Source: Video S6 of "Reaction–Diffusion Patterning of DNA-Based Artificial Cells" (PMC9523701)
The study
The authors build membraneless artificial cells, which are roughly spherical, porous condensates (10–40 µm) self-assembled from cholesterol-bearing DNA junctions. No living cells are filmed. The condensates carry evenly distributed single-stranded "base" strands, to which DNA "patterning" strands added to the solution can bind. The authors test how strands of different lengths distribute inside.

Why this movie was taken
It is the three-strand case, a zoomed-in view of one condensate exposed to an excess of p1 (16 nt, Alexa 594, red), p6 (30 nt, unlabelled, so dark) and p8 (40 nt, Alexa 488, green). All three compete for overlapping sites on the base strand. Colour reports labelled strand; excess strand in solution is too dilute by comparison to be seen. No stop strand is listed for this movie. Single-panel confocal equatorial section; 128 frames, printed clock 5 min 13 s to 1 h 25 min 12 s (about 38 s per frame on average). The clock probably counts from strand addition. Scale bar 20 µm.

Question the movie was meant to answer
Where in the condensate do the red and green signals appear, and how does their distribution change over time?

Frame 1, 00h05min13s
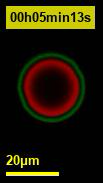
This artificial cell has no membrane and is not alive. Cholesterol-bearing DNA junctions hold together, through their hydrophobic cholesterols, as a porous condensate about 26 µm across. Single-stranded base strands throughout it serve as binding sites for strands that diffuse in from solution. Three strands compete for overlapping sites: short p1 (16 nt), unlabelled p6 (30 nt) and long p8 (40 nt). Shorter strands should move through the pores faster, whereas longer ones can form more base pairs and probably replace shorter ones by toehold-mediated strand displacement. The experiment asks whether this contest between speed and binding strength sorts the strands into layers, and how those layers move.

By the first frame the condensate is already patterned. p8 occupies a thin shell, roughly 1.6 µm thick, at the surface, while p1 forms a broader shell inside it, sharp at its outer edge and fading toward a nearly dark core. That graded inner edge suggests p1 is still diffusing inward and binding, so the core's base strands are probably mostly free. The narrow dark gap between p1 and p8 is where p6 would be expected, having displaced p1 ahead of p8. Being unlabelled, p6 is inferred rather than seen, but in the paper's movie with p1 and p8 alone the two labelled zones adjoin with no such gap, which supports the inference.

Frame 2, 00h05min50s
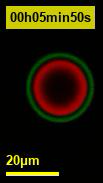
The layers have changed very little in 37 s, but what change there is fits displacement from the outside in. The outer edge of p1 appears to have retreated by roughly 0.2–0.3 µm while the condensate's outer diameter stays the same, so p1 is probably being stripped from base strands at its rim rather than the whole body shrinking. The p8 shell looks marginally broader and a dark gap still separates it from p1, as expected if p6 is advancing ahead of p8 and taking p1's sites. These shifts are close to the resolution limit, so later frames must confirm them.

p1 still fades gradually into a dark core, so its strands have not yet filled the centre. The condensate has drifted sideways by about 3 µm with its rings intact and concentric, which suggests that the pattern is carried by strands bound to the DNA network.

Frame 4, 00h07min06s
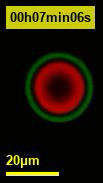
P1 is now clearly losing ground at its rim while gaining it toward the core, which confirms the tentative retreat noted earlier. Over 76 s the outer edge of p1 moves inward by roughly 0.6 µm, while its graded inner front advances faster, by about 2 µm. The p1 shell therefore broadens as the dark core shrinks and begins to show a faint signal. Short p1 is still diffusing through the pores and binding free base strands. The supply probably includes both p1 from solution and p1 displaced from the rim, which can rebind deeper; the label cannot separate these sources.

The p8 shell thickens inward by a few tenths of a micrometre while the condensate keeps its diameter, so the strands are redistributing within a stable network. The dark gap moves inward with the p1 rim and looks slightly wider, consistent with unlabelled p6 displacing p1 somewhat faster than p8 displaces p6.

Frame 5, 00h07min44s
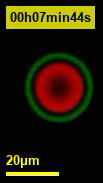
P1 is now reaching the very centre of the condensate while its outer territory keeps eroding. Its graded inner front moves in by roughly 1–1.5 µm in 38 s, and the core, nearly dark before, now carries a weak but clear signal, so base strands there are starting to be occupied. The outer part of the p1 zone stays about equally bright as that plateau widens inward. This suggests the sites there are nearly saturated and further p1 passes through to free sites deeper in. The shrinking core also holds few sites for its radius, because volume falls with the cube of radius, which should help it fill quickly.

At the rim, p1 retreats by another 0.3–0.5 µm, about the earlier pace or slightly faster. The p8 shell barely thickens, so the dark gap widens. That strengthens the inference that unlabelled p6 takes p1's sites faster than p8 displaces p6.

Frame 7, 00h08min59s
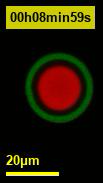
P1 has now filled the core, so the inward-loading phase is essentially over and displacement becomes the main process still reshaping p1. In 75 s the centre rises from a weak signal to nearly the brightness of the surrounding plateau, leaving only a slight dip. The plateau itself does not brighten, which fits base strands occupied close to capacity rather than p1 accumulating freely in the pores.

Meanwhile the p1 rim retreats by about 0.9 µm, a pace similar to before, and p1 becomes a shrinking disc rather than a shell. This retreat needs a competitor: in the paper's p1-only movie the strand fills the condensate in much the same graded way, but then stays to the rim. With few free sites left deeper in, newly displaced p1 probably has to escape outward through the pores. A faint p1 haze in the gap could be such strands in transit or incompletely displaced ones, though blur may contribute.

The p8 shell thickens by only a few tenths of a micrometre at constant condensate diameter, so the inferred p6 zone keeps widening.

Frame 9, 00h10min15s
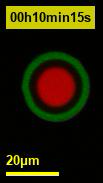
P1 is now purely on the defensive: its base strands are filled to the centre, and displacement keeps shrinking its domain from outside. The last central dip has disappeared, leaving an almost uniform disc, while its rim retreats by about 1 µm in 76 s, much the same pace as before. If the domain is roughly spherical, that removes about a third of its volume, yet the remaining p1 does not brighten. Displaced strands are therefore not piling up inside, which supports saturated sites and p1 escaping outward. A faint p1 signal spreads through the widening gap, at roughly a tenth of the disc's level. It fits strands in transit, though incomplete displacement remains possible.

The p8 shell thickens inward by only about 0.3 µm, so the inferred p6 zone widens from about 2.3 to 3 µm. Unlabelled p6 probably still outruns p8 because it is shorter and diffuses faster. The condensate's diameter remains constant, so strands are being exchanged on a stable scaffold.

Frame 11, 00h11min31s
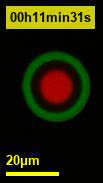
P6 is probably still stripping p1 from its base strands at a steady front, so the p1 domain keeps contracting without changing character. Its rim moves in by about 1.1 µm in 76 s, at much the same pace as before or slightly faster, leaving a radius near 6.3 µm. A sustained pace is notable, because p6 must cross an ever thicker occupied zone to reach the front. Spherical geometry probably compensates: each deeper layer holds fewer base strands, so fewer p6 arrivals are needed to convert it.

The p1 rim stays fairly steep, which suggests that displacement is fast once p6 arrives and that delivery through the pores sets much of the pace. The remaining p1 does not brighten, and may dim by a few per cent, again consistent with released strands leaving through the faintly labelled gap.

The p8 shell grows to just over 3 µm, adding about 0.4 µm. The inferred p6 zone therefore widens to about 3.7 µm, while the condensate's diameter holds.

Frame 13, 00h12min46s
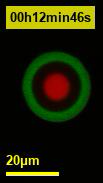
P6 is probably closing in on the centre, converting the last p1 territory through the same shrinking-core process. The p1 rim retreats by about 1.3 µm in 75 s, nearly evenly across the interval, leaving a radius of about 5 µm. If the domain is spherical, it has lost about half its volume. Yet the volume cleared is roughly 500 µm³, less than the 640 or so in the previous interval. This supports the geometric explanation: delivery of p6 is probably slowing along a longer path, but each deeper layer holds fewer sites, so the front keeps its speed or even gains slightly.

The remaining p1 stays evenly filled and no brighter, so displaced strands still seem to escape outward. The p8 shell advances by about 0.5 µm, to about 3.6 µm, but the inferred p6 zone still widens to about 4.6 µm. p8 remains well separated from p1, so it is probably displacing p6 rather than p1, on a network of unchanged diameter.

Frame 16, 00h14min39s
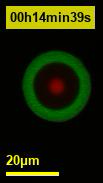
P1 is now being lost at the centre as well as at its rim, so the shrinking core is near collapse. The p1 radius falls from about 5 to 2.7 µm in 113 s, with retreat accelerating slightly through the interval, and the centre finally dims by roughly a quarter. p6 has probably begun to reach the central base strands: displacement at the front is not infinitely sharp, and once the p1 domain is as small as that transition zone, no untouched plateau remains. Blur from above and below the optical section could add to the dimming.

If spherical, the domain has lost nearly 85% of its volume, yet the volume cleared per minute is lower than before. The faster rim is therefore what convergence predicts, rather than evidence of faster p6 delivery.

The p8 shell reaches about 4.2 µm, advancing at a pace similar to the last interval on a network of nearly constant diameter. The inferred p6 zone now spans just over 6 µm.

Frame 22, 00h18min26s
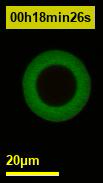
P6 has probably now taken the last base strands from p1, so the condensate goes from three zones to two: a p8 shell around a dark interior presumably filled with unlabelled p6. The remaining p1 spot shrinks and dims strongly within 38 s, is barely detectable after 76 s and is then gone. This quick finish fits converging fronts meeting over very few remaining sites. Bleaching is a poor explanation, since p1 vanished from the outside in and the same label shows no fading over half an hour in the paper's p1-only movie. p8 was still several micrometres away, which again points to p6 as the displacer.

The faint p1 haze in the former gap falls by roughly a third to a half once its source disappears, so part of it was probably displaced strands in transit. The rest, only about 6% of the former p1 level, lingers across the dark core. It could be p1 exchanging in from solution or a few sites not fully displaced.

p8 keeps advancing regardless, thickening from about 4.2 to 5.4 µm in 227 s, a pace close to before. Its inner edge remains fairly sharp, so p8 is probably now displacing p6 on the same network. The condensate lengthens slightly along one axis, by about 0.3 µm, which is near the limit of what can be resolved.

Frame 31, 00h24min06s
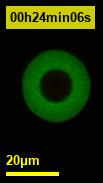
P8 is now advancing alone into the dark core, probably replacing unlabelled p6 on base strands by the same outside-in displacement that removed p1. Its shell thickens from about 5.4 to just over 7 µm in 340 s, steadily, leaving a core about 6 µm in radius. At a similar radius the p1 rim retreated at 0.8–0.9 µm/min; the p8 front moves at roughly 0.3 µm/min. Slower transport of the longer strand probably accounts for most of this. In the paper's p8-only movie, where there is no p6 to displace, the front moves at a similar 0.3–0.4 µm/min at comparable depth, so slow exchange against p6 looks like a minor brake, if strand concentrations were alike.

If spherical, the core has lost about half its volume, but the volume cleared per minute has fallen since the previous interval while the front kept nearly the same pace, so geometry again offsets a longer delivery path.

p1 does not refill the core, where only a weak residue persists, although excess p1 should remain in solution. That argues that the core's sites are mostly occupied by p6 rather than empty. The condensate itself lengthens slightly along one axis, to about 27.6 µm, while its shorter axis stays near 25.8 µm. Longer strands entering the shell may be straining the network.

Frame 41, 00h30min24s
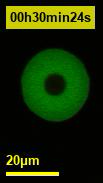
P8 continues to convert the core at a steady pace, probably displacing p6 from base strands layer by layer. The core's radius falls from about 6 to 4 µm in 378 s, a retreat of just over 0.3 µm/min with no clear acceleration, leaving a p8 shell about 9.4 µm thick. If spherical, the core has lost nearly three quarters of its volume, yet the volume converted per minute has dropped to about 55–60% of that in the previous interval. p8 delivery therefore still seems to slow with depth while convergence keeps the front moving.

A constant speed alone could also suggest that slow exchange sets the pace, but slow exchange should let p8 penetrate ahead and blur the front. The steep part of the boundary remains only about 1 µm wide, barely broader than optical blur makes the outer surface, which favours delivery through the pores as the main limit. Behind the front the p8 signal no longer changes at a given depth, consistent with sites near capacity there. The newly converted inner layers are brighter than those near the surface, perhaps because the outer network holds fewer strands per volume.

The condensate keeps lengthening slightly along one axis, to about 27.9 µm, with the other unchanged near 26 µm.

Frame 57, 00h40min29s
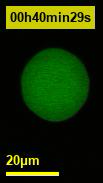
P8 has now reached the centre, apparently completing its takeover of the base strands, so the transient layers have erased themselves into one p8 domain. The dark core shrinks from about 4 to below 2 µm in radius over five minutes, its retreat quickening from nearly 0.4 to almost 0.5 µm/min. It then fills over about three more minutes, leaving a faint dip that is essentially gone by 38.5–39 min. If spherical, the core loses volume ever more slowly even as its rim speeds up, so this is again convergence on few remaining sites, as in p1's collapse, rather than faster p8 delivery.

The centre ends brightest, about 30% above a layer 2 µm beneath the surface, with a smooth gradient between. The p1 signal in the paper's p1-only movie is flat below the first 1.5 µm, so edge blur alone is unlikely to explain this. The outer network may be more swollen or its sites less fully occupied by p8. p1 does not return. The condensate's longest axis is now about 28.1 µm, while the shortest remains 26 µm, so it has become slightly more elongated and faceted as p8 spread inward.

The layers thus look kinetic: faster, shorter strands led, but the longest, probably most strongly bound strand prevails.

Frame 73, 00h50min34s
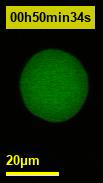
The condensate's strand pattern did not visibly change over these ten minutes. p8 remains throughout, still brightest at the centre and grading down toward the rim, at about the same overall level, and no dark core or p1 zone returns. The system appears to have reached its end state.

This persistence strengthens the idea that the earlier layers were kinetic. p1 and p6 should still be present in excess outside and able to enter the pores, yet p1 makes no visible inroad at the rim, where it would arrive first. A p8 strand that covers the overlapping site probably leaves the shorter strands little or no toehold from which to start displacement, making its takeover effectively one-way. Because p6 is unlabelled, some of it remaining bound cannot be excluded, and a larger share near the surface is one possible reason for the weaker p8 signal there.

The steady p8 signal also argues against marked bleaching or strand loss, and the condensate keeps its size, so the DNA scaffold seems to have survived the full exchange of its bound strands.

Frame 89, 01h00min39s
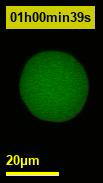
P8 still holds the base strands throughout the condensate, and the pattern does not visibly change over these ten minutes. Its graded signal, brightest at the centre, neither brightens nor fades in a sustained way. The p8-filled state has now lasted more than 20 minutes, about as long as p8 took to clear the core after p1 vanished. Any return of p1 must therefore be far slower than the displacement that removed it, or too slight to detect, and a limited exchange with unlabelled p6 would not show.

The condensate as a whole turns by roughly 14°. Its flattened stretch and its long axis swing round together, and the outline matches its earlier shape closely once that turn is allowed for. The section's height therefore falls by about 0.8 µm while its longest axis shortens only by about 0.2 µm. A uniformly surviving outline favours a rigid turn over reshaping of the cholesterol-linked network, although a small tilt through the optical section may contribute.

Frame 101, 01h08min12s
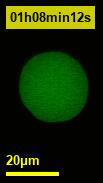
P8 keeps its hold on the base strands, and the strand pattern does not visibly change over these seven and a half minutes. The signal keeps its shape, brightest at the centre and weaker toward the rim, at about the same level, so the p8-filled state has now lasted almost 30 minutes. p1 still regains no visible ground, even at the rim where it would bind first, which further supports p8 occupation as the stable end point. Unlabelled p6 could still hold some sites unseen.

The condensate keeps its size, but its flattened edges swing a few degrees back and forth, with a net turn of about 10°, and the outline fits its earlier shape once turned. That points to a slightly faceted body rocking or turning in the optical section rather than progressive reshaping. A freely flowing droplet would be expected to round up under surface tension, so the persistent flat stretches suggest that the cholesterol-linked network is probably gel-like or solid on this timescale, even though its bound strands have been exchanged.

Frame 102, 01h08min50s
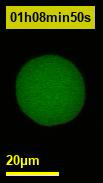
P8 still holds the base strands from rim to centre, and the strand pattern does not visibly change over these 38 s. p1 does not return at the rim.

What changes is the condensate's position: it shifts by nearly 2 µm as one body, while its label stays intact and its diameter holds. Nearly all other condensates in the paper's wider view of the same field stay still in this interval, so stage drift does not explain the step. Thermal motion alone could move a free sphere of this size in water by about that much, but this condensate usually moves only about 0.1 µm between frames. It probably rests on or sticks to the surface below and has briefly come loose, perhaps helped by a local flow or nudge.

The flattened stretch of surface travels with the condensate and turns with it by about 8°, as its outline matches before and after. A facet that survives the move weakly supports the gel-like network suggested earlier. Its slightly sharper look could come from a small tilt through the optical section and is too small to count as reshaping.

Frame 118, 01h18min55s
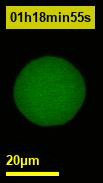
P8 keeps its hold on the base strands from rim to centre at about the same brightness. The strand pattern does not visibly change, so the p8-filled end state has now lasted about 40 minutes. p1 still regains nothing at the rim.

What changes is the condensate's orientation. Its outline turns only slightly at first, then between about 1 h 12 min and 1 h 16 min it swings by roughly 40° in the same direction, carrying the flattened stretch round the lower edge, and afterwards stays nearly put. The longer dimension switches from height to width, each changing by about 1 µm or less while their average holds near 27 µm. A slightly elongated, faceted body that turns, probably with some tilt through the optical section, explains this without any gain or loss of material. Tilt would also explain why the outline no longer matches its earlier shape so closely. Slow flow or thermal rotation could drive the turn. Local reshaping remains possible, but the lasting facets still favour a gel-like network over a freely flowing droplet.

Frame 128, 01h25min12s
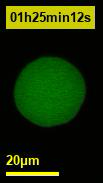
P8 still holds the base strands from rim to centre as the movie ends, and the strand pattern does not visibly change in these six minutes. The p8-filled state has now lasted about 47 minutes, longer than the 33 or so that separated the layered first frame from complete p8 takeover. Its signal remains strongest at the centre, about a quarter above a layer 2 µm beneath the surface. p1 makes no inroad: a very faint edge tint persists along part of the rim but neither strengthens nor moves inward. The paper's p8-only movie shows a similar tint with no p1 present, so it is an imaging effect rather than rebinding.

The condensate's outline holds until about 1 h 23 min. Then its lower flat stretch shifts slightly round the edge while the opposite side flattens a little. These changes fit a turn of about 10° better than local reshaping, and the diameter stays near 27 µm.

Overall, the layers appear to be a transient record of faster, shorter strands arriving first, erased as the longest and probably most strongly bound strand prevails.

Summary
The condensate's porous DNA network holds base strands for which p1, p6 and p8 compete. Shorter strands probably spread faster, while longer ones pair more extensively and replace them by toehold-mediated displacement. At 5 min 13 s, p8 forms a thin surface shell. Inside it, beyond a narrow dark gap, p1 forms a shell around an almost unlabelled core. p1 reaches the centre by about 8–9 min and fills the core evenly by 10 min 15 s, while its rim is already retreating ahead of p8, presumably because unlabelled p6 takes its sites. p1 collapses toward the centre and disappears shortly after 14 min 39 s. By 18 min 26 s, a p8 shell surrounds a dark core presumably occupied by p6. p8 then advances at roughly 0.3 µm/min, somewhat faster near the end, and fills the centre by about 38.5–39 min. The p8-filled state persists to 1 h 25 min 12 s, brightest at the centre rather than perfectly uniform. As p8 spreads, the condensate also becomes slightly longer along one axis; later the whole body turns without visible change in its strands. Transport therefore appears to order the layers temporarily, while binding strength sets the end state.

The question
The movie answers this clearly for the labelled strands. p8 starts at the surface and p1 inside it (5 min 13 s). p1 spreads inward to become a central disc (10 min 15 s), then shrinks and disappears, leaving p8 around a dark core (18 min 26 s). p8 subsequently fills the whole section and stays, with a centre about 30% brighter than a layer 2 µm below the surface (40 min 29 s to 1 h 25 min 12 s). For the three-strand contest the answer is partial: p6 is inferred from the dark zone between p1 and p8 and from the core where p1 does not return. The paper's other movies support this, since p1 with p8 alone shows no dark gap and p1 alone fills the condensate and stays. The movie also misses the first stages, since layers already exist at the start, and a p6 remnant cannot be excluded.

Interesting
1. The p1 and p8 fronts stay narrow and keep nearly steady speeds until accelerating near the centre. This could mean that strand delivery limits conversion, with spherical convergence offsetting longer paths. p8 advances at a similar speed in the p8-only movie, so displacing p6 seems to slow it little. Across 21 condensates in the wider view of this experiment, the time for p8 to fill rises roughly as radius to the power 1.5, and the time for p1 to vanish as radius to the power 1.2. These lie between the 1 expected for a reaction-limited front and the 2 expected for pure delivery. Confidence is moderate, because not every condensate was cut at its equator. Varying strand concentration and measuring whole volumes would separate the two limits.

2. p1 leaves a faint signal in the dark zone. It falls by a third to a half when the p1 domain disappears, but the rest lingers in the core until p8 arrives, whereas the core in the p8-only movie is dark in this channel. Part is probably displaced p1 escaping outward, and part p1 exchanging in from solution or incompletely displaced. Confidence is low to moderate. Photoactivating p1 in the core and following it, or measuring FRAP in the gap, could distinguish these.

3. The condensate's mean diameter rises from about 26.3 to 26.9 µm, mostly while p8 is advancing, and its longest axis grows by about 1 µm while the shortest barely changes until p8 fills the centre. The p8-only condensate grows by about 5%, while the p1-only one does not grow. Longer bound strands might swell the network through added charge and bulk, which could also explain why p8 looks weaker near the surface. Confidence is moderate for the growth but low for the cause, since tilt or sectioning could contribute. Three-dimensional volume measurements with a scaffold label, with and without p8 and at different salt concentrations, would test it.

